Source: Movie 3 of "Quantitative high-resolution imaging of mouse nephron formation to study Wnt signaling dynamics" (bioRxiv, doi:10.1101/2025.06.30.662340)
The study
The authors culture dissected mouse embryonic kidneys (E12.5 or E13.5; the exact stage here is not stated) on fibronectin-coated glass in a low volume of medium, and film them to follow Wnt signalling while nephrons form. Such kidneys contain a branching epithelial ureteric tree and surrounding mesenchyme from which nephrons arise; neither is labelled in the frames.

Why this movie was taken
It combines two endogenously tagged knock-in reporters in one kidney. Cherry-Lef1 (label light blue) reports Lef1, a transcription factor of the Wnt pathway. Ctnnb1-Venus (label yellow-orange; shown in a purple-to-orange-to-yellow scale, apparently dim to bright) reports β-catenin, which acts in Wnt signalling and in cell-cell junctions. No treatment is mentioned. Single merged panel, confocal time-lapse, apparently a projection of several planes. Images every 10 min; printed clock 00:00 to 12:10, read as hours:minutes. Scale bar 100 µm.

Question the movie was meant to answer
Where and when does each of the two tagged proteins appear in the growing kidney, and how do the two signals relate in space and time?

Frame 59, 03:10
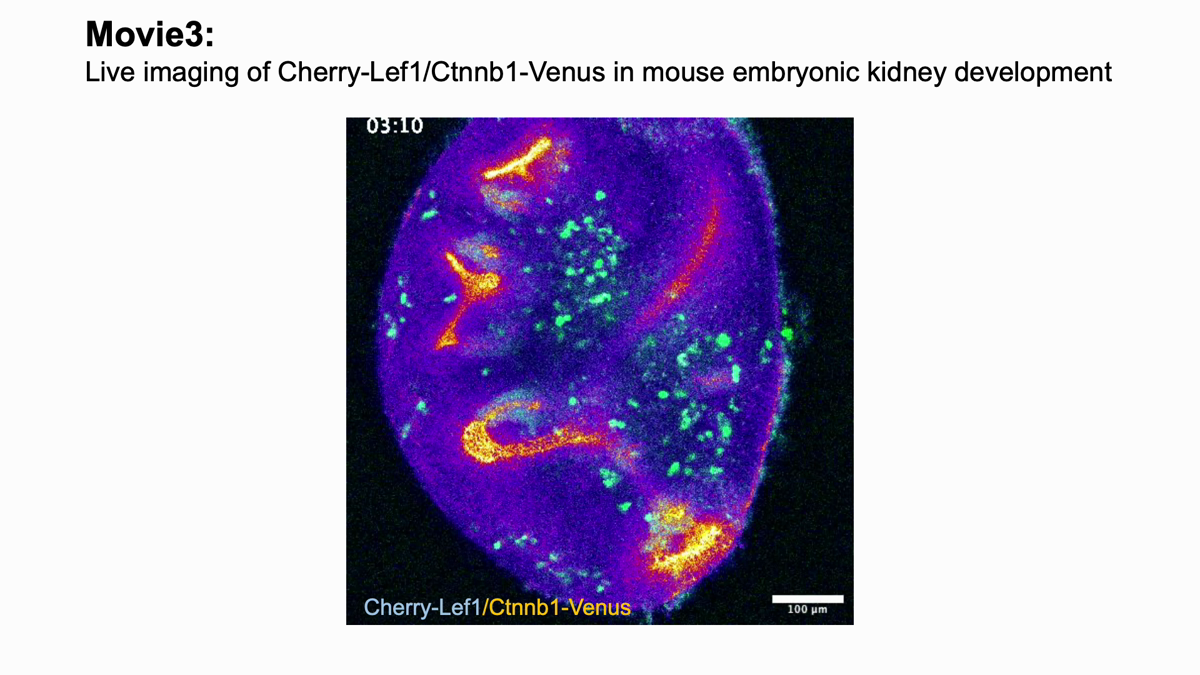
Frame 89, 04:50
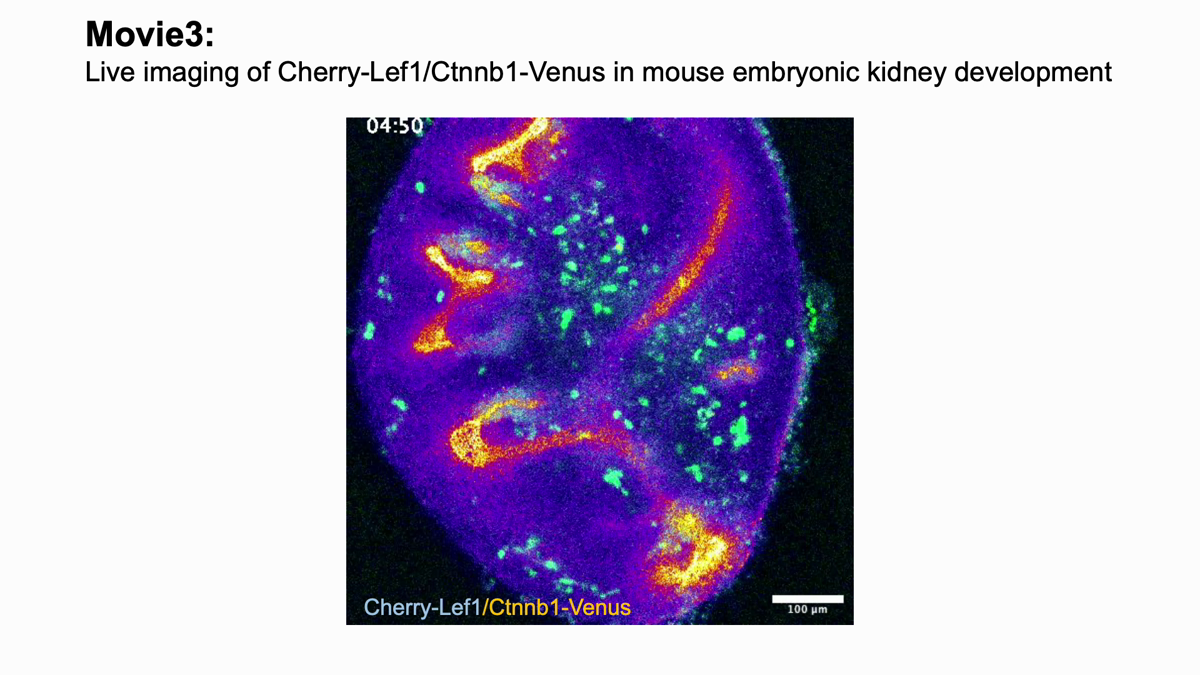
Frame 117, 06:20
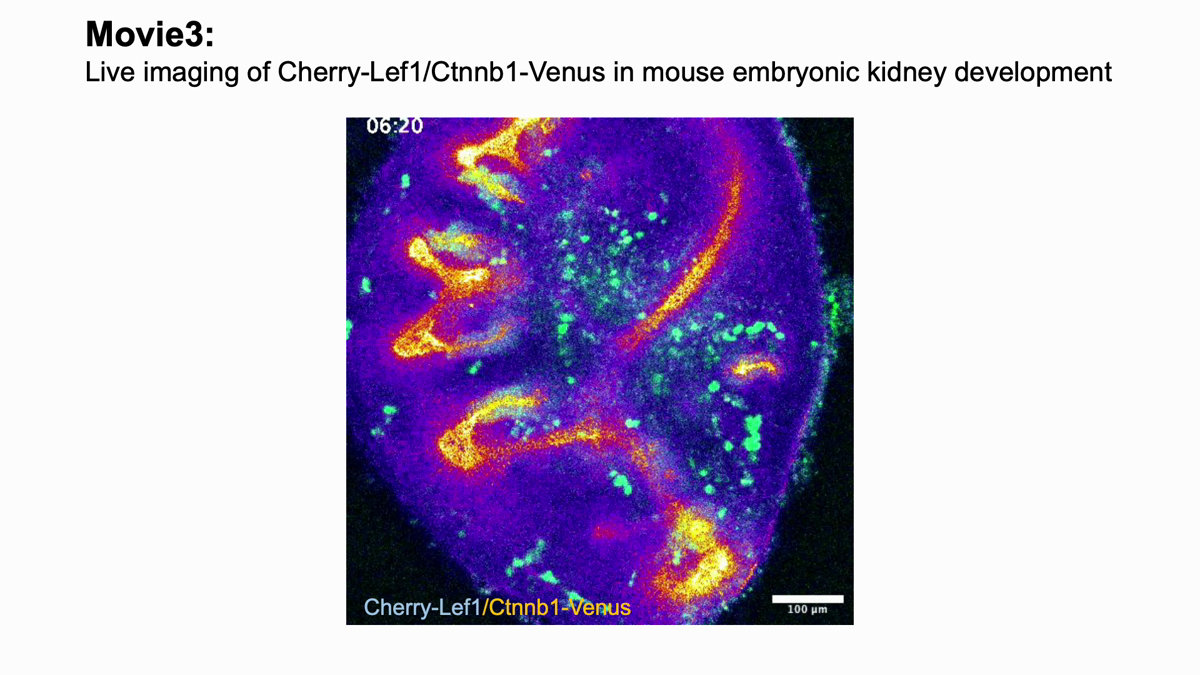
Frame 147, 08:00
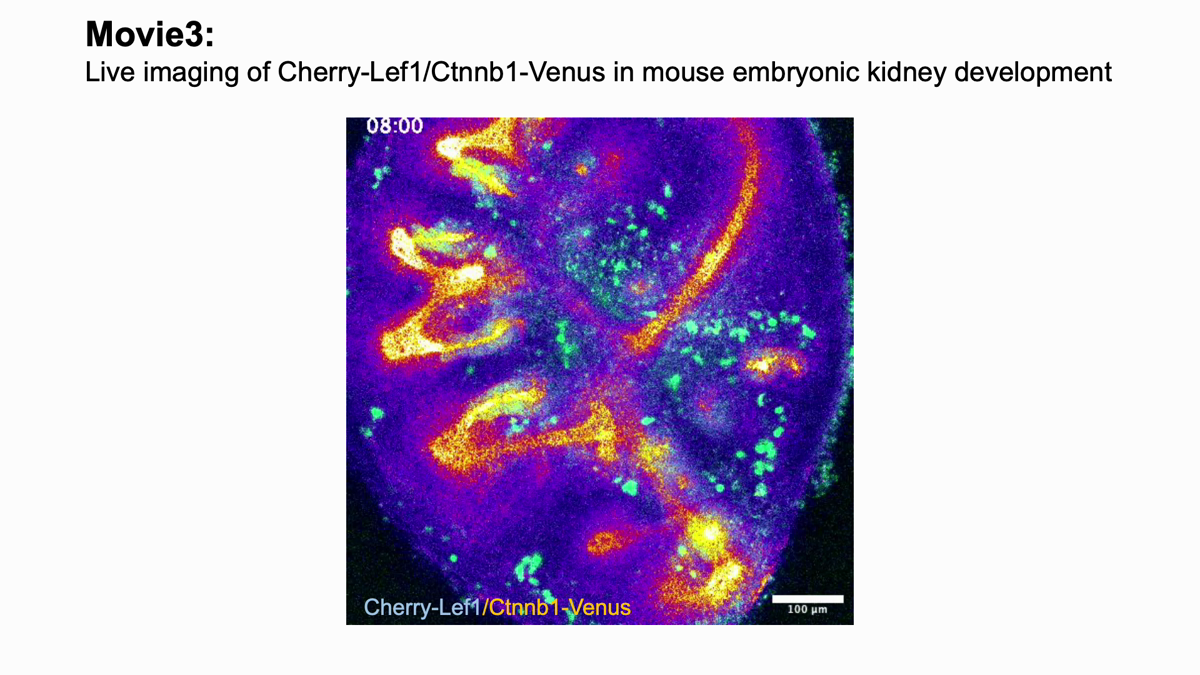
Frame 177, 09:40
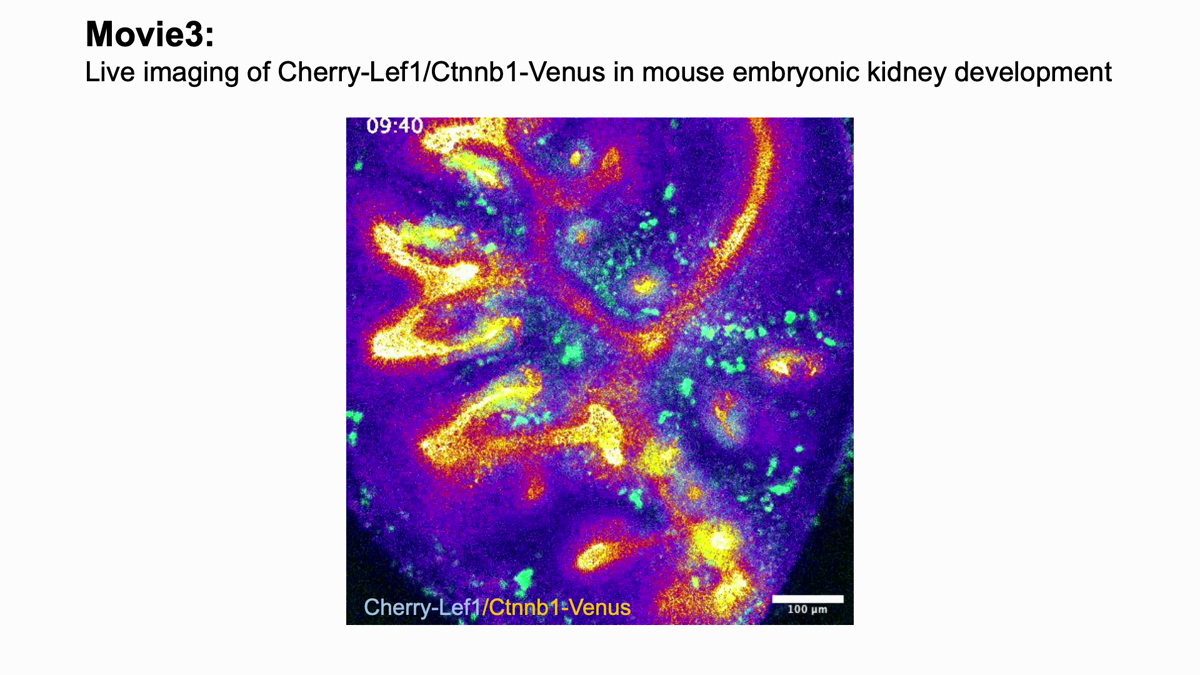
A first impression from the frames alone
Β-catenin line starts at the ureteric-tip end and lengthens through a Lef1 patch that was already present. Seen: Cherry-Lef1 is present as a haze from the start and becomes a distinct patch. A Ctnnb1-Venus line then appears at the end facing the ureteric tip (about 04:00), spans the patch by about 05:30 and later thickens, with Lef1 still alongside. Known: β-catenin activity in early nephrons is highest at the distal end, which joins the ureteric tip. Inference: junction assembly may spread as a wave from the tip-facing end instead of starting everywhere at once. The long-branch precursor shows no clear direction, so either the wave is not universal or that one was caught too late. An oblique structure rising through the imaged planes would look the same.

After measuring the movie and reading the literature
Beta-catenin line in a nephron starts tip-side
In one of four forming kidney tubules measured, a faint line of the junction protein beta-catenin clearly appears first beside the ureteric tip and extends through cells that already carry Lef1, as the authors themselves report in general terms, but the same line later brightens from its other end and the other three tubules do not clearly follow that order.

A nephron begins as a cluster of cells beside a ureteric tip that becomes a small epithelial vesicle. The first reader saw β-catenin appear as a line at the tip-facing end of one such precursor and lengthen through a patch already positive for Lef1, and suggested a wave of junction assembly. The decisive tests (z-stack, ureteric lineage label, junction stain) cannot be run on these files, so mechanism stays untested.

The observation holds for the named precursor. Movies 1 and 2 are the same kidney with the channels separate. Lef1 fills the patch from time zero. A β-catenin ridge rises above the off-line null beside the tip at about 02:20, a quarter further on at about 03:20, and in the far half between 04:20 and 05:20. Onset follows distance from the tip for thresholds 6 to 20 (rho 0.70 to 0.92), and at 12 survives jittering the path (0.87 to 0.95). It starts about 1.5 h earlier than reported.

The wave is weaker. In this same precursor the order reverses for strong signal, because the far end brightens first (rho -0.42 to -0.85 at thresholds 40 and 50), and the far end has its own bright spot at 05:00. Of four precursors measured, one is clearly tip-first. The one above the fork is the opposite (rho -0.5 to -0.85), the long-branch one is left-censored and inconsistent, and Movie 4 is mixed: positive at low thresholds (0.56 at 12), strongly negative at 25 (-0.93), with the tip-side stretch of the line filling in last. Tip glare could depress tip-side contrast in some of these.

Depth remains open. The projections come from nine planes 8 µm apart, the already formed ureter also brightens and seems to lengthen, and Lef1 under the line doubles in the same window. Against it, Lef1 shows no tip-first order.

The paper already states the finding: β-catenin in the ureteric tree, then at the distal end of the vesicle, then spreading proximally, with Lef1 preceding it in this very movie. I viewed all six figures; only Lef1 is plotted along the axis, and Fig. 3b shows a proximal hook green while the tip-side limb is weak. The nearest earlier work opened describes distal-to-proximal spread of a Wnt reporter and cadherin-catenin complexes in this transition.

What is left is a caution: the authors' distal-first sentence fits the faint first signal in one of four precursors, not clearly the rest. Already in the source paper; low interest.

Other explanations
1) Oblique or deep structure entering the imaged planes as the explant flattens (0.25). For: 9 planes 8 µm apart, maximum projection, blur and registration; pre-existing ureter also brightens and seems to lengthen (near-trunk end from about 40 to 80-100 between 02:00 and 07:00); Lef1 under the line doubles in the same window. Against: Lef1 is in view from time 0 and rises along the whole patch, if anything more at the far end, with no tip-first order. Needs the z-stack.
2) Ureteric epithelium extending from the tip (0.07). For: continuous with the tip. Against: lies inside the Lef1 patch; the authors report no Lef1 in the ureteric bud. Needs a lineage label.
3) Tip glare or display scaling (0.05). For: the tip saturates, glare overlaps the tip-most positions, and median tissue signal rises 34-36 to 79. Against: most of that rise is after 08:00 and the larger flank is subtracted.
4) Multi-focal or mid-first line formation as the commoner pattern (0.3; concerns all precursors, so it overlaps with the favoured reading of this one). For: checks. Against: the named precursor, and Movie 4 at low thresholds.

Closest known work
Nearest: the source preprint 10.1101/2025.06.30.662340 (opened): same observation and direction in words. Left as new: only the timing measurement, the threshold dependence and the exceptions.
PMC4337611, Lindström 2015 (passages opened): TCF/Lef::H2B-GFP highest distally, propagating distal-to-proximal in time-lapse; states, citing Georgas 2009, that the RV polarises and joins the ureteric bud distally. Same axis, but transcriptional activity, not junctional protein.
PMC11463967, 2024 (passages opened): cadherin-catenin complexes drive aggregation of Wnt-induced progenitors; Cdh3 in the distal late RV. Same transition, no live order along the axis.
PMC6828815 (not opened, abstract opening only): β-catenin in nephron segmentation.
Eight searches returned no live description of junction order along the renal vesicle; this is not proof of absence.

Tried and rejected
Half-rise times of raw Venus gave no clean tip-to-far order: half-time to 06:40 is about 04:30-05:30 over most of the line, with the tip-most part of the patch later; confused by tip glare and overall brightening. Movie 4 onsets against its null: near zero at most positions because membranes already show at time 0; a threshold sweep was used instead, and it is mixed and path-sensitive (jitter rho 0.26-0.80 at 12, -0.79-0.16 at 20, -0.99 to -0.47 at 40). Upper precursor: ridge already above null mid-patch at time 0, so its true start is not seen. Ureter path drifts off the line after about 06:00; only its raw rise is used. Movie 2 as a replicate: rejected, same kidney.

